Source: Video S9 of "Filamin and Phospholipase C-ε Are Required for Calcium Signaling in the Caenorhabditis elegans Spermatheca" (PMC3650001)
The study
The authors image the spermatheca, a contractile myoepithelial tube of the gonad that stores sperm and is the site of fertilization. It has a distal constriction, a central bag and a spermatheca-uterine valve. They study living, anesthetized worms with mutations or RNAi in genes for calcium signaling, the cytoskeleton and myosin regulation.

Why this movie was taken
It belongs to the part on non-muscle myosin and its regulators. The worm was fed RNAi against mel-11, which encodes a subunit of myosin light chain phosphatase. Single panel, DIC (transmitted light, grayscale); no fluorescent marker is shown. Ventral is down. The printed clock is minutes:seconds and runs from 00:00 to 18:06; playback is 20 times real time. The file has 1087 frames but only about 363 distinct ones, so the picture changes about every 3 s. No scale bar; the 100 × 50 µm field given for the calcium movies is not stated for this one.

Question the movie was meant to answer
How do the spermatheca and the oocyte behave around ovulation when mel-11 is depleted?

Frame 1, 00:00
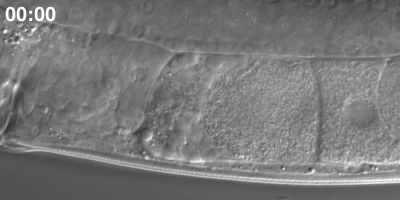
The spermatheca is waiting, closed and apparently unstretched, next to an oocyte that looks close to ovulation. It lies between the proximal gonad arm, where large granular oocytes queue in single file, and the uterus, which runs toward what is probably the vulva at the far edge and contains no recognizable embryo, so this may be one of the first ovulations. The most proximal oocyte presses against the distal spermatheca. It shows no nucleus, whereas its neighbour has a clear, round one; nuclear envelope breakdown during maturation would explain this, though the nucleus could be out of focus.

In wild-type worms, sperm signals trigger maturation, the contractile sheath pulls the distal constriction over the oocyte, and the bag stretches and fertilization occurs. The bag then contracts while the spermatheca-uterine valve opens, expelling the embryo. Calcium release and Rho kinase favour phosphorylation of myosin light chain and so contraction; the phosphatase containing MEL-11 reverses it. Depleting MEL-11 should therefore leave myosin overactive, testing whether the tissue can relax enough to admit an oocyte and hold it. DIC shows shape and movement only, so myosin activity must be inferred. The granular material within the folded spermathecal region probably includes sperm, but individual cells cannot be resolved.

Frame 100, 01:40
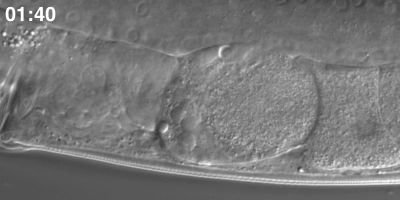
The proximal gonad is contracting rhythmically and pulling the spermatheca toward a rounding oocyte, so ovulation is probably under way. From the first seconds, the boundary between this oocyte and its neighbour bows and flattens again and again, by up to about a tenth of the oocyte's length, while the uterus and body wall hardly move. Myoepithelial sheath cells squeezing the oocytes would do this, but images about 3 s apart are too sparse to give a rate. The oocyte's ventral distal corner lifts from the body wall between about 01:10 and 01:24, its dorsal side bulges, and a bright line now ends at that corner, perhaps the distal lip of the spermatheca. In wild type, nuclear envelope breakdown and rounding are the first visible signs of ovulation (PMC5148669), which fits the missing nucleus noted earlier.

The uterine end of the spermatheca shifts toward the oocyte while the oocyte's distal face, twitching aside, barely moves, and the granular region between them narrows. The sheath is therefore probably drawing the spermatheca over the oocyte, although spermathecal contraction could contribute. The distal constriction cannot be resolved, so entry is not yet certain.

The neighbouring oocyte's nucleus blurs and shifts, more likely from displacement out of focus than envelope breakdown. Depleting MEL-11 has evidently not blocked oocyte rounding or this pulling; whether the bag can dilate remains untested.

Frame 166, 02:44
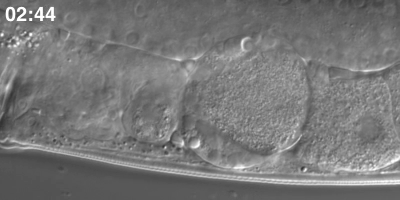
The oocyte is probably now inside the spermatheca, with the wall stretched around it. The rhythmic twitching of the proximal gonad fades at about 01:45, just as the oocyte's distal face moves uterus-ward, and the face flattens by 02:00 while the dorsal edge of the surrounding tissue slides distally over it. The face then rounds again. The bright wall that reached the ventral distal corner earlier stays there and thins, as expected if the sheath has drawn the distal opening over the oocyte. Closure behind the oocyte cannot be judged.

The uterine end keeps moving steadily toward the oocyte, so the oocyte becomes shorter along the tube and bulges dorsally. The bag has therefore dilated, weakening the idea that MEL-11 loss prevents relaxation, but overactive myosin could already be squeezing it.

The granular, probably sperm-containing strip thins. A smooth, rounded pocket is outlined beyond the uterine end by about 02:00, and coarse granules appear inside it from about 02:32. Sperm may be forced through a leaky valve, although a focus shift revealing other granular cells could look similar.

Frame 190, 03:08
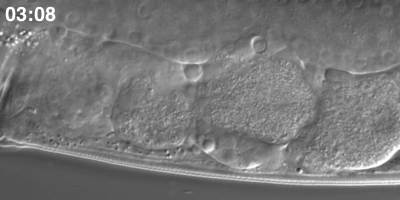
The spermatheca is probably already squeezing the oocyte out through its uterine valve, within about a minute of apparent entry. The pocket beyond the valve first holds coarse clumps, perhaps including sperm. From 02:52 fine granules spread through it, and by 03:08 it has grown dorsally and toward the uterus, matching the texture of the oocyte cytoplasm. Meanwhile the oocyte loses height dorsally and its rounded distal face becomes angular. This paired filling and shrinking favours real flow over the focus shift considered earlier. The narrow boundary between the two masses is probably the valve, and whether the oocyte is passing through whole or tearing is unclear. A clear body also grows in the cleft dorsal to the valve, between uterus, bag and distal gonad arm, perhaps body-cavity fluid filling the space that opens as the two chambers round up.

In this study's wild-type recording, the valve stays shut for about five and a half minutes after entry, and other work gives 3–5 minutes in a bag closed at both ends (PMC7340503). MEL-11 loss would keep myosin light chain phosphorylated, so the bag could contract too early and too hard. A weak valve would give similar leakage, but the angular distal end suggests active squeezing there as well.

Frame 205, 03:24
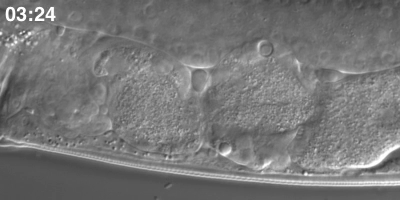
The spermatheca keeps driving the oocyte into the uterus. The uterine portion fills and swells dorsally into a rounded mass of fine granules, while the portion still in the bag loses height as its ventral edge lifts and its outline softens. Its distal end hardly moves, but the probable valve shifts distally, so the bag is also shortening. Clear cells bulge beneath the oocyte, probably spermathecal wall cells bunching as the tissue contracts.

Coarser granules appear along the dorsal side of the uterine mass by 03:12, then extend toward the uterus, ending in a curled tip by 03:20. They are probably sperm or oocyte fragments displaced ahead of the incoming cytoplasm. The smooth contour of the main mass favours a lobe squeezed through a narrow neck over freely spilling cytoplasm. A small second pocket opens beneath the clear body in the dorsal cleft by about 03:14 and joins it by 03:24, so the cleft deepens between uterus and bag. This cleft probably lies outside the tube and marks the waist at the valve; a tight waist could pinch the oocyte, but no cut through the cytoplasm is visible here. Sustained myosin activity after MEL-11 loss would explain this continuing squeeze.

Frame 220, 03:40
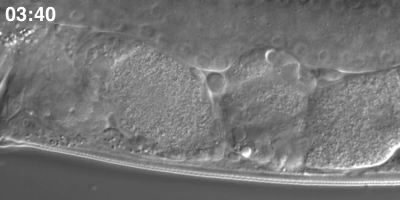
The spermatheca has now pushed most of the visible oocyte cytoplasm into the uterus. The uterine mass gains height and spreads distally until, by about 03:34, it fills the space up to the dorsal wall, and the coarse material beside it is pressed aside so that its curled tip disappears. Meanwhile, the bag's granular content shrinks to patches separated by clear tissue.

The probable valve keeps moving distally, so the bag is shortening as it empties. Clear, rounded cells become more prominent beside the valve and ventrally, and fine oblique creases appear by 03:36, consistent with a relaxed-length wall folding as its contents leave. The next oocyte's proximal face advances slightly and straightens, probably taking up the vacated space.

No channel is visible across the valve, but continued transfer implies an opening outside this focal plane. Whether the remaining cytoplasm is still joined to the uterine mass is therefore unclear. This sustained emptying, with no sign of a holding phase, fits excess myosin activity after MEL-11 loss.

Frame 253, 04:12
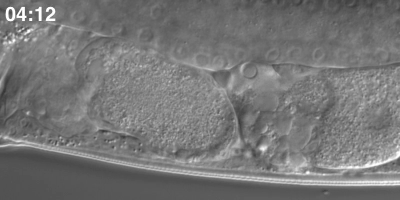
The spermatheca has emptied and is collapsing behind the expelled oocyte, and it probably pushes a last portion of cytoplasm backward, toward the gonad. The cytoplasm in the uterus now forms a smooth, elongated mass. It lengthens toward the uterus from about 03:50, and its distal face bulges against the thin boundary that is probably the valve, so it looks largely confined and not freely spilling. The granular patches in the bag give way to clear, rounded, overlapping cells. Its dorsal dome flattens between 03:56 and 04:06, as expected when a stretched myoepithelium shortens and folds.

At about 04:02 a granular patch shows in the distal half of the bag; within six seconds it slides distally, rounds up and dents the next oocyte, whose proximal face moves back over the same seconds. This is probably leftover cytoplasm squeezed out by the closing bag, perhaps through its distal opening. It may have entered from another plane, but the gut, body wall and next oocyte hardly change, so a focus shift alone is unlikely. Such a remnant means the oocyte was probably torn; in other mutants with faulty ovulation, oocytes pinched during entry leave a piece trapped in the proximal gonad (PMC7340503). Excess myosin activity could explain squeezing in both directions, but fertilization and eggshell formation cannot be judged.

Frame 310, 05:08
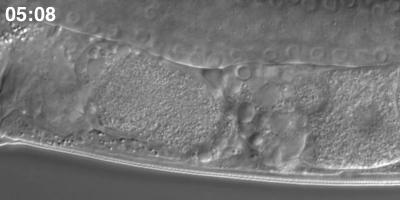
The spermatheca has finished its main expulsion and stays collapsed, with no sign of reopening, while the oocyte cytoplasm settles in the uterus. The taut, bowed boundary at the probable valve slackens after about 04:22 and loses its smooth arc as the uterine mass draws back slightly from it. Pressure across the valve has therefore probably fallen. The mass ends up more angular, with clear rounded bodies at its margins and no distinct eggshell, so normal embryo formation remains unconfirmed.

Beside the valve, smooth rounded bodies become sharply defined by 04:32 and then barely move. They could be bunched wall cells, displaced sperm or membrane blebs, partly revealed by a focus shift. The granular lobe near the next oocyte persists and looks more rounded and separate, favouring a trapped fragment over a bulge of that oocyte, and so tearing. The continued collapse fits high myosin activity after MEL-11 loss, but an empty wild-type bag also closes, so it is not specific evidence.

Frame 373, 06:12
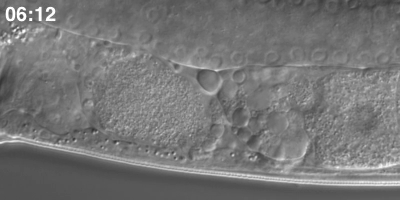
The spermatheca stays collapsed, with no sign of refilling, while the expelled cytoplasm relaxes further inside the uterus. The uterine mass draws back from the probable valve, mostly after about 05:30. Clear rounded bodies occupy the space it leaves, and the boundary itself sharpens into a thin, straight line by 05:52. The mass is therefore no longer being pushed from behind, and probably nothing is flowing through the valve in this plane.

The bag's ventral outline becomes a smooth bowl with fine radial creases by 06:12, consistent with a shortened wall around an almost empty lumen, although focus drifts slightly. Dorsally, the clear body wedged between uterus, bag and distal gonad arm, which was pressed into a small triangle as the bag emptied, expands and rounds again. Its shape has followed its neighbours, as trapped fluid would, though a rounding cell remains possible.

The next oocyte keeps its pale nucleus and shows no rounding, so maturation has not visibly begun. The granular lobe beside it is less distinct, but body-wall granules sharpen at the same time, so focus drift can explain this and it says little about whether the lobe is separate. No eggshell is visible around the uterine mass.

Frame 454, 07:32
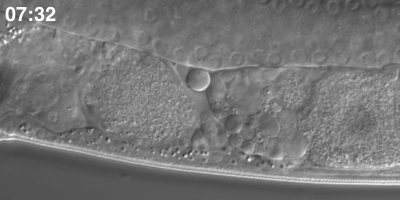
The spermatheca remains collapsed and is not refilling, but its dorsal side is being carried toward the uterus. The body in the dorsal wedge and the granular patch beside the next oocyte move almost equally far, the clear bodies at the valve about a third as far, and the bag's ventral distal edge and the next oocyte's nucleus hardly at all. The tissue is therefore sheared more than lengthened, probably by slack left dorsally as the uterine mass retreats, and this does not show that the wall has lost tension.

The wedge body rounds from a teardrop to a nearly perfect sphere by about 07:06, then holds its shape. Surface tension is probably rounding a membrane-bound droplet or detached cell that is no longer squeezed by its neighbours.

The uterine cytoplasm withdraws from its ventral distal corner by about 06:52 and still shows no distinct eggshell. Beside the next oocyte, the rounded granular patch becomes distinct again, as a trapped fragment would when it returns to focus. Small ring-like bodies in the bag near the valve could be retained sperm. The next oocyte keeps its nucleus, so another ovulation is not evidently imminent.

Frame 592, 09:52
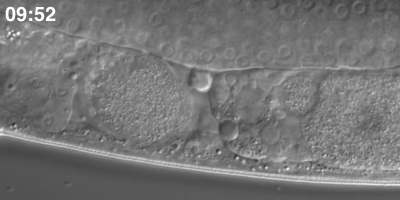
The expelled oocyte is rounding up in the uterus while the spermatheca stays collapsed and rearranges slowly. The uterine mass changes from angular to a smoother oval, its dorsal and distal margins becoming convex, and a clear gap persists between it and the probable valve. A cell under cortical tension would round this way once squeezing stops, so its membrane is probably intact or has resealed. That does not establish fertilization, and no distinct eggshell is visible.

In the bag, the cluster of small clear bodies near the valve fades from about 08:20 as a coarse granular patch spreads along the ventral wall. Sperm or trapped cytoplasm may be settling there, although focus drift could contribute. One sphere remains against the valve. The bag's ventral distal corner extends into a point beneath the next oocyte, suggesting slight local relaxation or traction from the gonad.

The rounded granular patch beside that oocyte persists with a clearer border, strengthening the trapped-fragment interpretation. The oocyte's pale nucleus remains visible.

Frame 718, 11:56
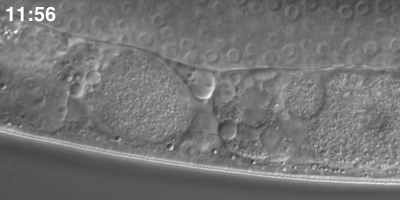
Fluid is probably collecting in the dorsal wedge while the expelled oocyte rounds further and the spermatheca stays collapsed. A small smooth droplet enters the cleft between uterus and dorsal gonad arm by about 10:02, travels to the wedge sphere by 10:32, and by 10:42 the two have become one elongated body, which rounds up again by about 11:02. A second droplet appears as that happens, touches the large body by about 11:22 and merges by about 11:28; the enlarged body fills much of the wedge by 11:56. Repeated arrival, merging and re-rounding favours fluid, perhaps pseudocoelomic, over the detached cell I suggested earlier; the rounding oocyte may be opening space or displacing the fluid.

The oocyte's distal and ventral margins become more evenly convex, consistent with continuing cortical tension. Clear vesicle-like bodies appear at its uterine end from about 10:54, possibly blebs, debris or uterine cells brought into focus. No eggshell is distinct.

In the bag, the granular patch is now almost circular with a sharp border, further favouring a resealed oocyte fragment and therefore tearing during expulsion. The bag shows no refilling, and the next oocyte does not visibly enter it.

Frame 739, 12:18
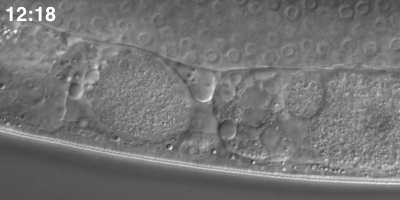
Clear droplets are merging at the uterine end of the expelled oocyte. At 11:56 a small body sits just dorsal to a larger one. By 12:00 the larger body has stretched toward that position and the small one is gone, and by 12:04 the larger one is round again. Such rapid fusion and rounding suggests liquid drawn in by surface tension, which makes uterine cells, one of my earlier options, unlikely for this body. At 12:08 another small body appears in nearly the same place, then edges toward the large one without merging by 12:18. Fluid probably arrives in pulses, as in the dorsal wedge, though its source is unknown.

The wedge droplet's tip pushes slightly farther between uterus and bag. The oocyte stays rounded, with a smoother line along its ventral uterine side, which could be its membrane, the uterine wall or a focus change, so it is not evidence of an eggshell. The spermatheca stays collapsed, and its round granular inclusion, probably an oocyte fragment, holds its shape.

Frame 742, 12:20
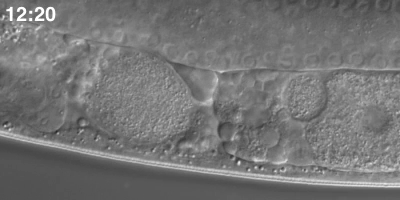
The spermatheca, oocytes and gonad probably did nothing new in these two seconds. Cells, droplets and body-wall granules all change together, so the focal plane has moved, and the loss of the clear droplets at the uterine end of the expelled oocyte is not evidence that they burst or were absorbed.

The new plane does add depth to the picture. The next oocyte shows a distinct round nucleus, so its nuclear envelope is probably intact and it has not visibly begun maturation. The granular inclusion beside it keeps a round, sharp border at this level too, supporting a roughly spherical, membrane-bound oocyte fragment left by tearing. The bag is still packed with clear, rounded bodies, probably folded wall cells, and holds no whole oocyte, so its collapse is not confined to the earlier plane. The wedge body also persists, as a sizeable fluid pocket would. The expelled oocyte remains granular, with no distinct pronucleus or eggshell here.

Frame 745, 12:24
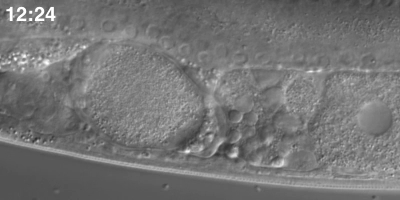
The tissue probably did nothing new in these four seconds. Gonad, gut and body-wall detail changes abruptly by 12:22 and then holds still, so this is another focus change that samples a different depth.

The next oocyte's nucleus is now crisply round and smooth, firmer evidence than at 12:20 that its envelope is intact and maturation has not visibly begun. The expelled oocyte has a broader, rounder outline here, so this plane probably lies nearer its widest section, and cortical tension seems to have rounded it in depth too. A thin line follows its margin, but uterine wall or plasma membrane could make that line as readily as an eggshell, and no pronucleus is distinct.

The granular inclusion looks smaller with a softer border, as expected nearer the edge of a roughly spherical oocyte fragment. The bag remains packed with clear, rounded bodies. The large wedge body is absent at this level, so the fluid pocket is probably shallower than my last note implied, not suddenly drained.

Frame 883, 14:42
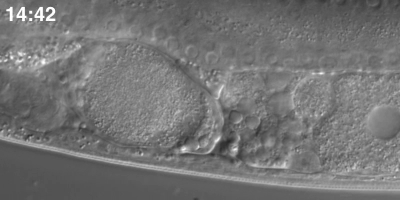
The spermatheca stays collapsed while the gonad draws its dorsal side away from the uterus. The next oocyte, the distal gonad arm and the granular inclusion all shift distally by similar amounts, mainly before 13:30, and the dorsal part of the probable valve follows them. Clear bodies in the bag and the ventral bag edge hardly move, and the ventral part of the valve slips slightly back toward the uterus. The curved valve therefore tilts and the dorsal bag lengthens a little, which traction from the gonad explains without needing higher pressure in the uterus or active relaxation. The bag does not reopen.

The expelled oocyte's ventral distal margin withdraws slightly, so a crescent of coarse granules and a few clear bodies persists between it and the valve, perhaps sperm, debris or leaked cytoplasm. A sharp fold appears at the valve's dorsal end from about 13:32, probably wall buckling there, although slow focus drift could sharpen it.

The inclusion becomes rounder and sharper, as a resealed fragment would under cortical tension. Where oocyte and valve separate, the line noted at 12:24 continues along the valve, so it is probably uterine wall there, not eggshell. The next oocyte's nucleus remains intact, with no sign of maturation.

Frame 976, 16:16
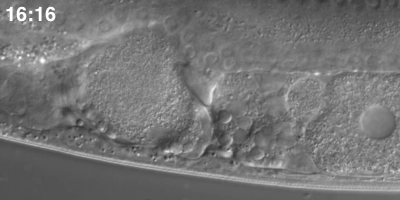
The uterus is probably contracting or being pulled around the expelled oocyte, reshaping it while the spermatheca stays collapsed. Little moves until about 15:12. A clear wedge between uterus and bag then deepens, and by 16:16 the oocyte bulges dorsally, its distal dorsal side flattens inward and the ventral uterine wall lifts. Much of this comes after 16:00, too fast for the slow cortical rounding seen earlier. Uterine muscle is a plausible cause, though a gut movement or fluid filling the wedge could press similarly, and a focus shift exaggerates the change.

The valve, granular inclusion and next oocyte all drift a similar distance toward the uterus, about as far as the next oocyte had moved away by 14:42, so the bag is carried along with little change in length, rather than opening. Its ventral distal edge stays put, so it is probably anchored there. The oocyte deforms without visibly spilling, so it is soft but probably enclosed, and no eggshell is distinct. The next oocyte keeps its nucleus and shows no maturation.

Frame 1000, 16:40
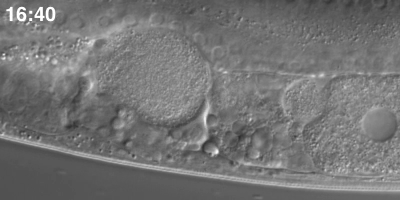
The uterus has probably squeezed, or been pushed ventrally, hard enough to drive the expelled oocyte dorsally and toward the spermatheca in one quick jerk. Between 16:20 and 16:24 the oocyte loses its flattened distal side, becomes a smooth oval and rises off the ventral wall, while clear, vesicle-like material fills the space beneath it. A jump this fast points to muscle, probably uterine, more than to cortical tension, although release of a constraint or a roll out of plane could contribute. The next oocyte's sharp nucleus and the granular inclusion barely change, so a focus shift alone is unlikely.

The clear wedge between uterus and bag collapses in the same step, as expected if displaceable fluid filled it. The probable valve straightens and the oocyte then settles against its dorsal part, but does not re-enter the bag, which stays collapsed. The oocyte's intact, rounded outline after this push supports a sealed membrane; it still shows no distinct eggshell.

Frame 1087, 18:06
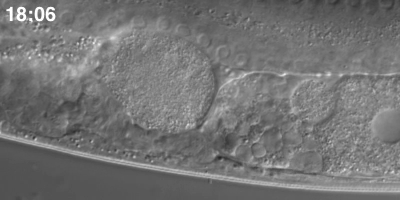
The collapsed bag is twitching rapidly while the uterine oocyte settles against more of the valve. The folded bag next to the valve shifts from one image to the next throughout the first half of this interval, far more than it did before the jerk, and then calms to about half that level. The next oocyte moves less and the uterus and ventral body wall much less, so the bag or valve cells are probably contracting in small pulses, although tugging by the sheath could contribute. The images are too far apart to give a rate.

A clear crescent separates oocyte and valve at 16:54; by 17:08 it has closed, the probable valve has swung oblique and the sphere lodged beside it is gone, leaving wall folds converging on a ventral point. Fluid was probably displaced, though a slight focus change could hide the sphere. Afterward the bag's dorsal edge peels distally into a rounded shoulder, slowly reopening the wedge, while the fragment and next oocyte drift distally with the gonad arm and the expelled oocyte follows slightly. The gonad is therefore probably carrying the bag along; the bag still admits nothing.

By the end, the expelled oocyte remains rounded and enclosed but without a distinct eggshell, and the next keeps its nucleus. MEL-11 depletion allowed apparent entry but not holding: rapid expulsion and the probable fragment fit excessive myosin contraction, although without a control or myosin readout in this movie, the cause remains inferred.

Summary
The spermatheca is a myoepithelial tube that must relax to admit an oocyte, hold it during fertilization, then contract to expel it. MEL-11 belongs to the phosphatase that lowers myosin light chain phosphorylation, so its depletion should favour contraction. At 00:00 the spermatheca was closed beside an oocyte with no visible nucleus. The proximal gonad twitched repeatedly, probably from sheath contractions, until about 01:45 while the oocyte rounded and the spermatheca was drawn over it; entry was probable by 02:44. Almost at once, from about 02:52, oocyte cytoplasm began appearing beyond the probable valve. Most had reached the uterus by 03:40, and the bag had collapsed by 04:12. At 04:02–04:08 a last granular portion moved the other way, toward the gonad, and rounded up beside the next oocyte, where it stayed, probably a torn-off fragment. The bag never visibly refilled. The next oocyte's nucleus persisted to the end. The expelled oocyte slowly rounded between about 07:32 and 12:00, then was abruptly reshaped after 16:00, probably by uterine muscle, after which the collapsed bag twitched rapidly. No distinct eggshell appeared.

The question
The movie answers partly. After MEL-11 depletion, the oocyte still rounds and apparently enters, and the bag dilates around it (01:06–02:44). The spermatheca then fails to hold it: cytoplasm moves into the uterus from 02:52 to 03:40, whereas in the study's wild-type recording the valve stays shut for about five and a half minutes after entry, and other work gives 3–5 minutes (PMC7340503). The oocyte probably tears, judging from the granular inclusion left behind (04:06, clearest from 11:56 to 18:06). The bag stays collapsed through 18:06. Premature, excessive contraction fits best: loss of SPV-1, another brake on spermathecal contraction, often severs oocytes on entry or exit, and MEL-11 depletion has been reported to make the spermatheca burst under tension (PMC11518831). A weak valve could contribute. One worm in DIC, without a matched DIC control or myosin readout, cannot establish cause, and complete entry, distal closure and fertilization remain unresolved.

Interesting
1. The bag seems to squeeze cytoplasm out at both ends, and both pieces then round up with smooth outlines, suggesting that membranes reseal after tearing and the cortex stays tense. Confidence is moderate. Membrane and histone markers, with an eggshell or permeability dye, would show whether the oocyte was sealed, fertilized and shelled, and whether the inclusion is enucleate.

2. Clear droplets appear between uterus and gonad, merge and round up again (10:02–11:28); others merge at the oocyte's uterine end by 12:04. They may be displaced body-cavity fluid or leakage from stressed tissue. Confidence in merging is fairly good, in the source low. A secreted fluorescent protein in the body cavity, imaged in three dimensions, could distinguish these.

3. The empty, collapsed bag twitches after 16:36, though it had been nearly still for ten minutes. Calcium pulses in a spermatheca unable to switch off its myosin, or tugging by the sheath, could cause this. Confidence is low to moderate. A calcium sensor with faster imaging would test it.

4. The next oocyte keeps its nucleus for at least 18 minutes. Maturation may be delayed because sperm or their signals were displaced, or this may be a normal interval; ovulation normally repeats about every 20 minutes (PMC6473838). Confidence in any delay is low. Longer recordings with labelled sperm and matched controls would test it.

